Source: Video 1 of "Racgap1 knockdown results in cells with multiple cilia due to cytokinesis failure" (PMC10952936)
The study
The authors re-analyse a whole-genome siRNA screen for genes that affect the number of primary cilia per cell, then follow up one candidate, Racgap1, by siRNA knockdown in mouse and human cell lines.

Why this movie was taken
It belongs to the live-imaging set that follows cells through the cell cycle. Mouse kidney collecting duct cells (mIMCD3) stably express LifeAct-GFP, a reporter of F-actin, shown in greyscale. The label on the frames also names RFP-5HT6 (5HT6 is a ciliary membrane marker), but only one channel is shown, taken to be LifeAct-GFP. The treatment is not printed: the cells received either siRNA against Racgap1 or scrambled control siRNA, and which one is unsure. Single field, Nikon Biostation IM, 40x. The printed clock runs from 11 h 15 min to 17 h 15 min over 41 frames, about 9 min apart (the methods state 5 min). Scale bar 10 µm.

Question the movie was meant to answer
How do the cells in this field behave over these six hours, including any that enter division, and what do they look like afterwards?

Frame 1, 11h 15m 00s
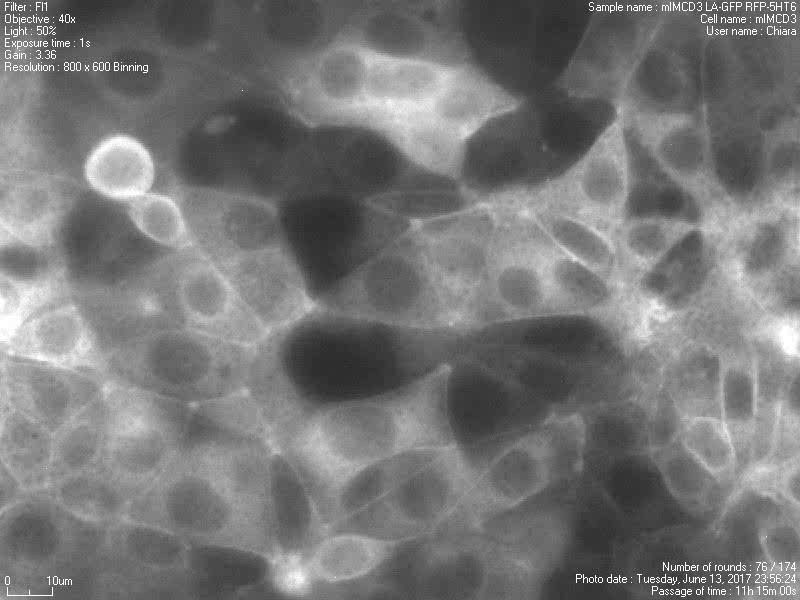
These mouse collecting duct cells have formed a crowded epithelial sheet, and most are flat and in interphase. LifeAct-GFP traces F-actin as thin lines along many cell borders, with brighter foci where several cells meet, as expected of actin belts anchored to junctions. Unbound reporter fills the cytoplasm and leaves nuclei as dimmer ovals. The very dark cells are probably low expressers, since brightness varies with reporter level as well as with actin.

In a normal cycle, an epithelial cell resorbs its cilium around mitotic entry, rounds up under a stiffened actomyosin cortex, divides and respreads; the daughters regrow cilia after exit. Racgap1, with the kinesin MKLP1, forms centralspindlin, which recruits Ect2 and so helps activate RhoA at the equator. When its function is lost in other systems, furrows can start and then regress, leaving multinucleate cells [PMC6784142]. The movie can test rounding, furrowing and daughter separation, but it cannot show cilia, and the siRNA is unknown.

One cell, about 15 µm across, is already rounded, with a strong cortical F-actin rim around a dimmer disc. The disc is probably an intact nucleus, so this cell may be compact or loosely attached rather than in mitosis; it touches a smaller cell of the same kind. The bright cell in the upper part of the sheet seems to contain more than one nucleus, but its borders are too indistinct to call it multinucleate.

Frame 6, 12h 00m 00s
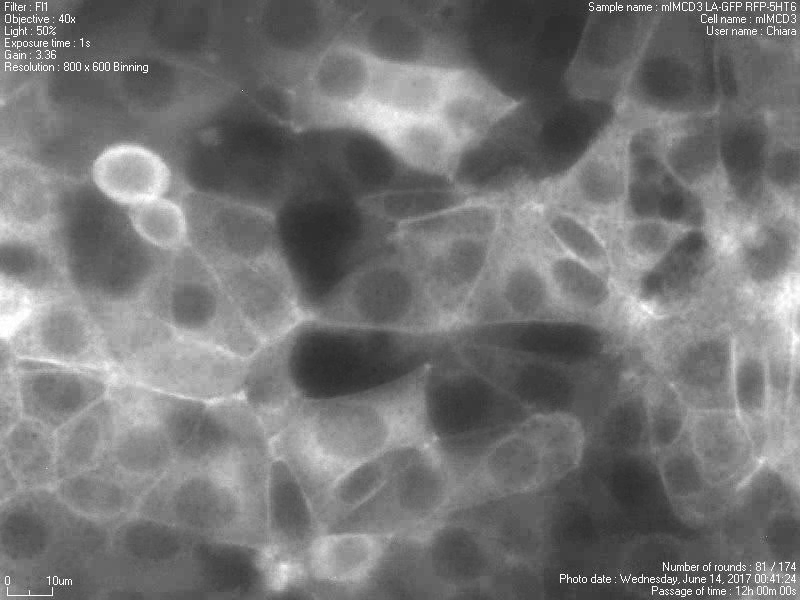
One cell in the flat sheet has probably just entered mitosis. It lies below and to the right of the rounded pair, and its nucleus was a clear dim oval until about 11 h 42 min, faint at 11 h 51 min and gone by 12 h 00 min, with LifeAct-GFP now even across the cell body. Nuclear envelope breakdown would do this by letting cytoplasmic reporter and actin mix into the nuclear space; a focus shift is less likely, because neighbouring nuclei stay distinct. The cell has brightened and F-actin is sharper along its borders, but it has not yet rounded, so cortical remodelling may only be starting.

The already rounded cell widens slightly into an oval over 45 minutes without furrowing, and keeps its dim disc off-centre inside a thick bright rim. A persistent nucleus fits a compact interphase cell better than a mitotic one. Its small neighbour has become plumper, and keeps a similar disc.

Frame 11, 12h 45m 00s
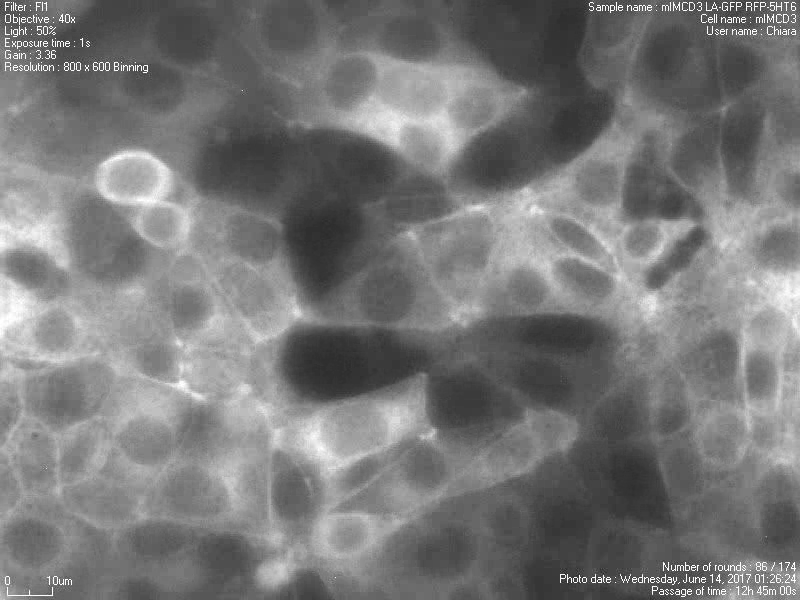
The cell that lost its nuclear outline near 12 h has divided, which confirms that it was in mitosis. It brightens until 12 h 09-12 h 18 min, probably because it grew taller in this widefield view, yet its outline never becomes fully round, so neighbours may have limited rounding. By 12 h 27 min a bright F-actin line crosses it and is strongest where it meets the lower border. An actomyosin ring has probably pulled the membranes in here within about one frame interval, leaving a new interface between daughters. That is about 30 minutes after nuclear envelope breakdown.

A dim nucleus returns in the left daughter by 12 h 36 min and is clear at 12 h 45 min, as a re-formed envelope excludes the reporter; the right daughter's is still indistinct. The new border meanwhile thins into foci. Furrowing therefore worked in this cell, but abscission is not visible, and a late failure could still fuse the daughters.

The rounded pair keep their discs and do not furrow, as expected of cells that are still in interphase.

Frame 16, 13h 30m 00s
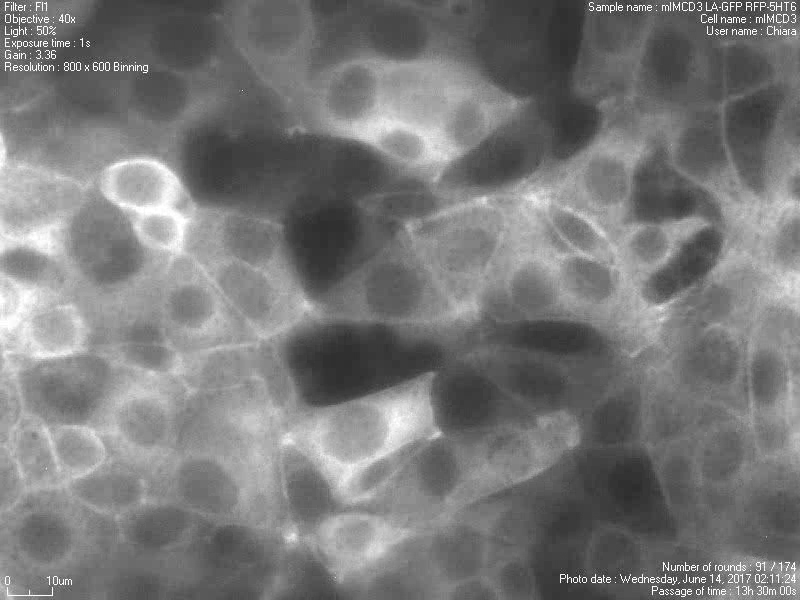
The first division has given two nucleated daughters: the right daughter's nucleus is visible by 12 h 54 min. The left daughter is changing, because an F-actin border now crosses its dark nucleus and by 13 h 30 min roughly half of the disc lies beyond that border. Either the nucleus slides beneath a border that lies higher in the sheet, or a neighbour's nucleus overlaps it; widefield light cannot separate these. Weak F-actin remains between the daughters, too little to judge abscission.

I see no clear new mitotic entry or furrow. The low-expressing cell near the right side roughly doubles the width of its exposed strip, from about 3-4 to 7-8 µm, while the small bright neighbour beside it keeps its nucleus. The strip was about 7 µm wide around 11 h 50 min and had narrowed since, so cells here cover and uncover one another reversibly, by spreading or by withdrawal of the overlapping neighbour.

The rounded pair keep their nuclei and press more tightly together, so the larger one has not entered mitosis. In the bright upper cell area, three clear nuclei persist and shift slightly, but missing borders still prevent calling it multinucleate.

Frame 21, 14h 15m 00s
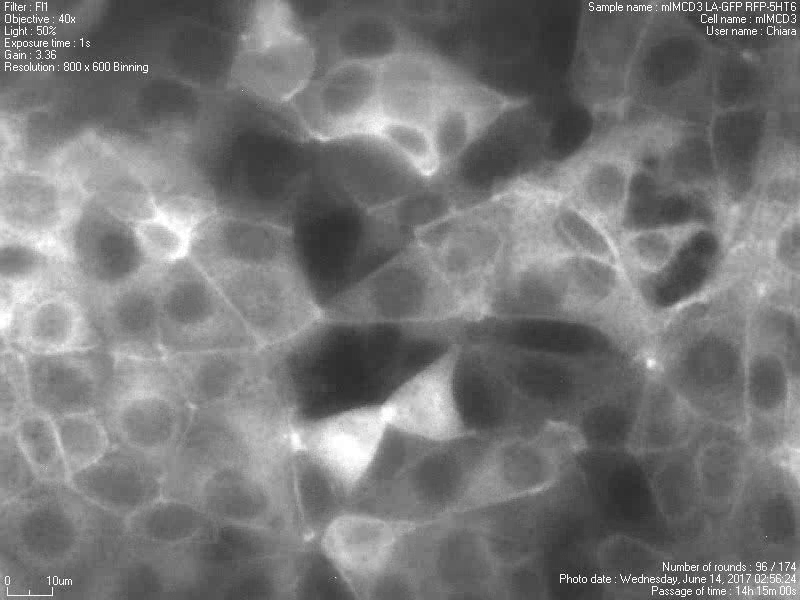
Three cells divide almost together. The bright cell below the large dark low expresser keeps a distinct nucleus at 13 h 39 min and has lost it by 13 h 48 min, as expected when the envelope breaks down and reporter floods in. It brightens without fully rounding and is deeply furrowed by 14 h 06 min, about 20 minutes later, with the deeper cut from its lower side. By 14 h 15 min two daughters taper to a bright F-actin focus, probably the residual contractile ring around the midbody.

A cell at the top edge loses its nucleus earlier, between 13 h 30 and 13 h 39 min, rounds up well, and cleaves into two lobes with F-actin between them by 14 h 15 min, about 36 minutes later.

The larger member of the rounded pair loses both disc and rim by 13 h 48 min and swells into a bright dome by 13 h 57 min. At 14 h 06 min it looks split, with a separate outlined lobe beside an intense F-actin focus, and it flattens by 14 h 15 min. Late mitotic entry and cleavage are probable, although overlap blurs the parts.

The first division's left daughter shrinks to a narrow strip between two F-actin lines, and the dark nucleus that it seemed to hold now lies wholly beyond its border. Borders emerging between the upper nuclei favour separate cells over one multinucleate cell.

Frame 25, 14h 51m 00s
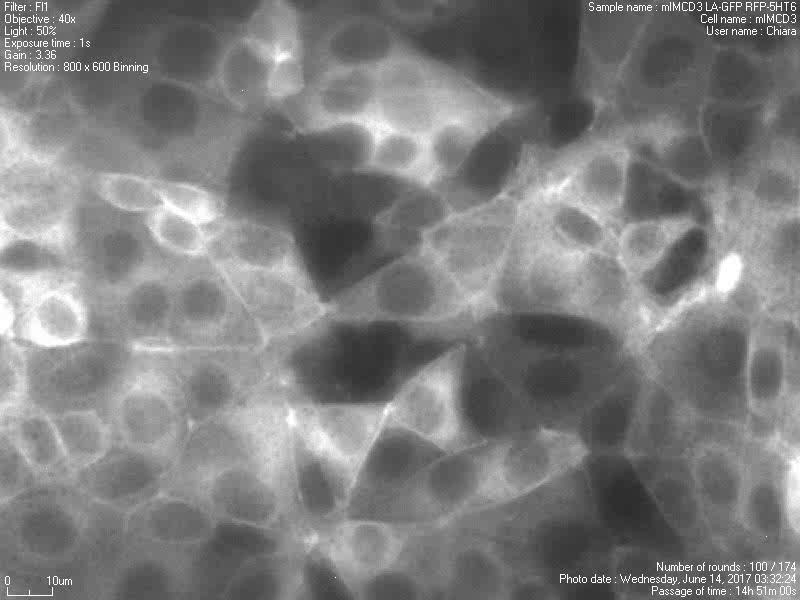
The second division is finishing: both daughters rebuild nuclei, each excluding the reporter again. The right daughter's nucleus appears by 14 h 24 min and is distinct by 14 h 33 min; the left one's is fainter but visible by 14 h 51 min. Both daughters dim, probably as they flatten out, and their borders with the dark low expresser straighten. An F-actin focus stays where they meet, so furrowing produced two nucleated cells, but abscission remains unproven.

In the cluster where the rounded pair sat, two elongated, nucleated cells now lie end to end beside the persistent small one. This fits the split seen at 14 h 06 min, so the larger member probably did divide; a hidden neighbour emerging is the alternative. The cell that cleaved near the top keeps a bright F-actin focus between its parts, and one daughter regains a dark nucleus by 14 h 33 min; the other's is unclear.

The first division's left daughter is reduced to a flat F-actin-rich lens with no nucleus visible inside it. Its exposed surface may be constricting as neighbours cover it, or it may be leaving the sheet.

A bright cell near the left edge strengthens its rim but keeps its nucleus, so it has not visibly entered mitosis.

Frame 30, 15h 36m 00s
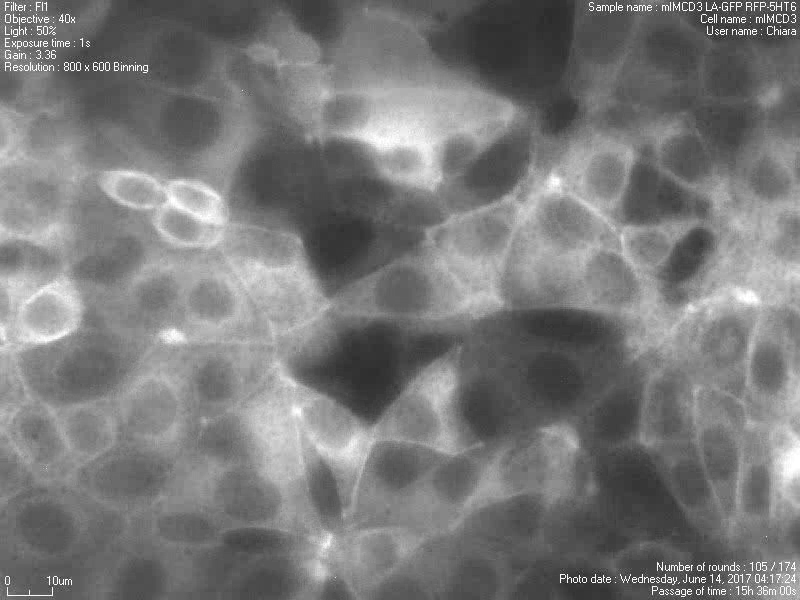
The bright upper cell probably enters mitosis. Its large, faint nucleus is still visible at 15 h 18 min, weak at 15 h 27 min and gone by 15 h 36 min, while neighbouring nuclei stay distinct, so its envelope has probably broken down.

The second division now reads as two separate, respreading daughters. Both have distinct nuclei, and the bright F-actin focus between them has faded as the dark low expresser's lower edge changes from nearly flat to a wedge pointing between them. The neighbour is probably filling in as the daughters relax apart, which makes re-fusion less likely, though abscission itself is unseen. Near the top, the cleaved cell flattens, dims and loses its F-actin focus, as expected after mitotic exit. The first division's left daughter shrinks further, from a lens to a compact F-actin spot. The elongated trio keep intact nuclei and sharper rims, so they remain compact.

On the right, the compact bright body breaks into patches by 15 h 09 min, then lines a neighbour's border; it could be a collapsing cell remnant or reorganising actin.

Left of that site, two nuclei appear inside one sharp F-actin outline. Each belonged to a separately outlined cell in earlier frames and neither has passed through mitosis, so a shared border has probably faded or moved out of focus; this is not a failed cytokinesis.

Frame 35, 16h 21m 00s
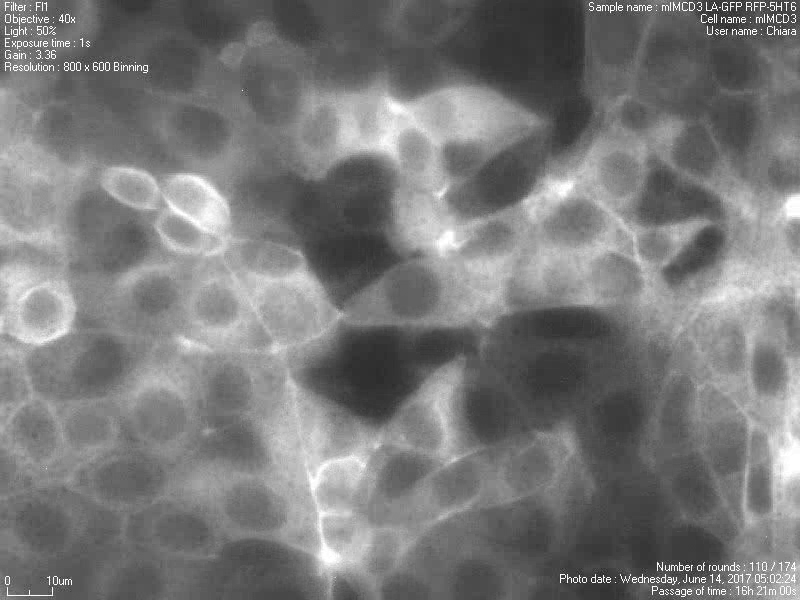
The bright upper cell divides about 30 minutes after losing its nucleus. It brightens and bulges with an F-actin spike on its upper edge at 15 h 45 min, and by 16 h 03 min a cleft opens at that site. Nuclei flank the cleft by 16 h 21 min, as expected if a contractile ring divided the cell and envelopes re-formed.

A second cell divides beneath the second division's left daughter. This narrow low expresser holds a dark elongated nucleus until 15 h 36 min; the nucleus fades at 15 h 45 min and is gone by 16 h 03 min. F-actin then thickens along the cell's borders, the cell widens and rounds by 16 h 12 min, and at 16 h 21 min a new F-actin line crosses it, making two compartments. The order fits envelope breakdown, cortical rounding and cleavage.

Below the upper cell, a smooth body about 18 µm across appears within one frame interval by 15 h 54 min, where a small dark cell's nucleus was visible until 15 h 45 min. It stays round for about 18 minutes, then narrows as F-actin concentrates on its lower side. A mitotic cell beginning to cleave is probable, but a large bleb covering the dark cell and then retracting is possible.

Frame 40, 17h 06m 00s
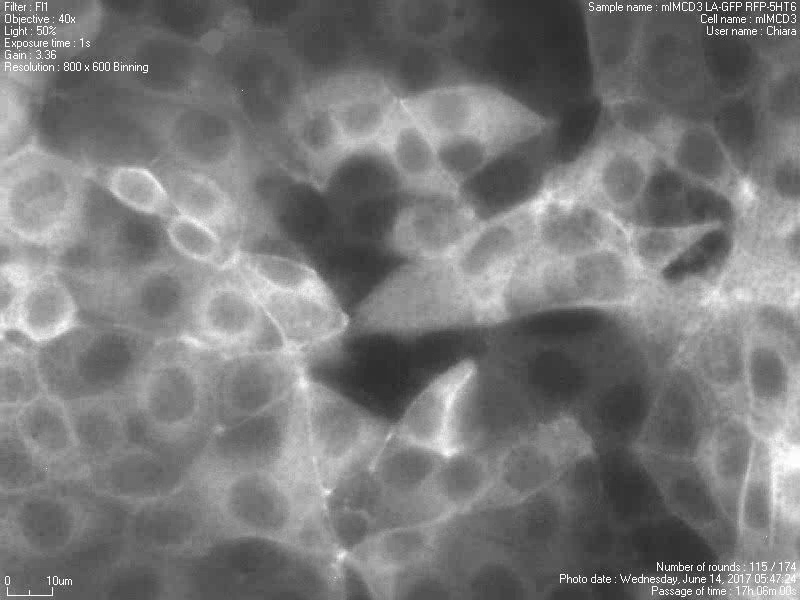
The large wedge-shaped cell between the two dark low expressers has probably just entered mitosis. Its nucleus is sharp through 16 h 48 min, weaker at 16 h 57 min and gone by 17 h 06 min, with even LifeAct-GFP across the body, as expected when the envelope breaks down. Neighbouring nuclei stay distinct, so a focus shift is unlikely. It has not rounded, much like the first two dividers at this stage.

The narrow low expresser that was crossed by an F-actin line leaves mitosis. Its bright arcs fade by about 16 h 39 min, but a thin line with a few foci still separates two compartments. The lower one holds a dark nucleus from 16 h 39 min and the upper one darkens more slowly, as expected if both daughters rebuild nuclei. The smooth round body loses its lower F-actin focus and gains a nucleus from 16 h 48 min, which favours a daughter cell over a bleb, though an uncovered underlying nucleus could mislead. The upper division's daughters now have clear nuclei, and their bright cleft has thinned to a fine border.

One of the two probable daughters of the rounded cell widens and loses its strong F-actin rim, so it is probably flattening, while the other stays compact. The second division's right daughter narrows as F-actin concentrates along one side, so respreading is not simply one-way.

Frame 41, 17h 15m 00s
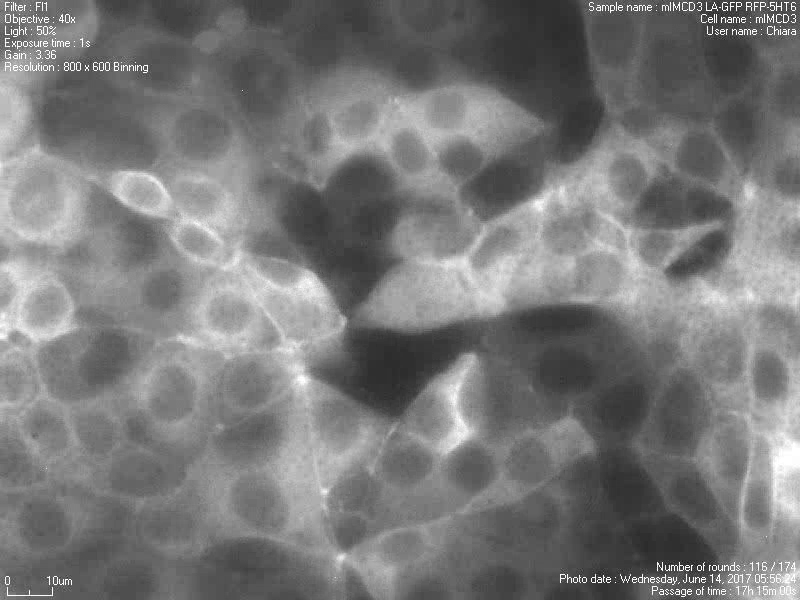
The wedge-shaped cell continues what looks like mitotic entry. Its nucleus has not returned, LifeAct-GFP brightens across the body, and its lower edge changes from nearly flat to bulging into the dark low expresser. Rising cortical tension and pressure would probably drive this, making the cell taller and rounder while neighbours hold its pointed end. F-actin also sharpens along its upper and right borders, though a slight focus change may contribute, since some other borders sharpen too. No furrow has formed when the movie ends.

The narrow low expresser's two daughters now each show a dark nucleus on either side of a thin F-actin line. The smooth round body's nucleus is darker than before, which further supports a daughter cell, but its sister is not identified. The upper daughters keep separate nuclei as their border fades, so membrane separation there remains unproven. The second division's right daughter keeps its actin-rich, bent side, and the nucleus beneath its base becomes larger and clearer, probably because the narrowing cell uncovers it.

Several cells here can furrow, but without the siRNA identity this cannot be assigned to control or Racgap1 loss.

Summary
Collecting duct cells in this sheet hold together through actin-lined junctions, yet keep changing shape and dividing. LifeAct-GFP reports F-actin, and its exclusion from nuclei also times nuclear envelope loss and return. Five cells lose the nucleus and then cleave: one in the flat sheet (lost by 12h 00m, new F-actin interface by 12h 27m), one at the top edge (13h 39m, 14h 15m), the bright cell below the dark low expresser (13h 48m, 14h 06m), the bright upper cell (15h 36m, 16h 03m) and a narrow low expresser (fading from 15h 45m, crossed by F-actin at 16h 21m). An actomyosin ring probably drove each cleavage, and nuclei returned afterwards.

Two more divisions are probable: the larger rounded cell (13h 48m, split by 14h 06m) and the smooth round body (15h 54m to about 16h 21m). The wedge-shaped cell lost its nucleus by 17h 06m and bulged by 17h 15m without furrowing. Meanwhile neighbours remodelled: a dark low expresser filled the wedge between the second pair, whose right daughter later narrowed as F-actin gathered along its side.

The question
The movie answers this partly. Most cells stay in interphase while reshaping within the sheet. Five divisions are well supported, with cleavage about 20-35 minutes after nuclear loss, two more are probable, and one mitotic entry is unfinished. Afterwards most daughters regain nuclei, dim and flatten, but not all alike: the first division's left daughter shrinks to an F-actin-rich lens and then a spot, while its sister stays flat and nucleated. I saw no furrow clearly regress, and the apparent binucleate cell near 15h 36m was two separately outlined cells earlier.

Abscission is never resolved and cilia cannot be assessed. Another LifeAct-like movie of the set, also without a printed treatment, shows many paired nuclei, and one cell there furrows and then holds two nuclei close together. The contrast suggests that this field is the control, but it is a guess: knockdown can be incomplete.

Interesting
1. Dividers differ in rounding: the top-edge cell and the narrow low expresser round up, while the first two described keep angular outlines. Neighbours and junctions may restrain some cells, or they may grow taller instead; mitotic MDCK cells rise by about 5 µm and deform their neighbours [PMC4696517]. I am fairly sure of the outlines, not of the cause. Confocal z-stacks of sparse and crowded cultures, with E-cadherin labelled, would test this.

2. The first division's left daughter loses almost all its exposed area between 13h and 15h 36m, and the dark nucleus that it seemed to hold ends beyond its F-actin border. It may constrict and leave the sheet, or slide under a neighbour. The shrinkage is clear; the fate is not. A nuclear marker with z-stacks would separate these.

3. The probable daughters of the rounded cell stay compact with strong F-actin rims until about 16h 30m; then one widens and loses its rim while the other stays compact. They may differ in substrate contact or cortical tension. The lineage is only probable, and a focus change could contribute. Z-stacks, paxillin labelling and myosin inhibition would help.

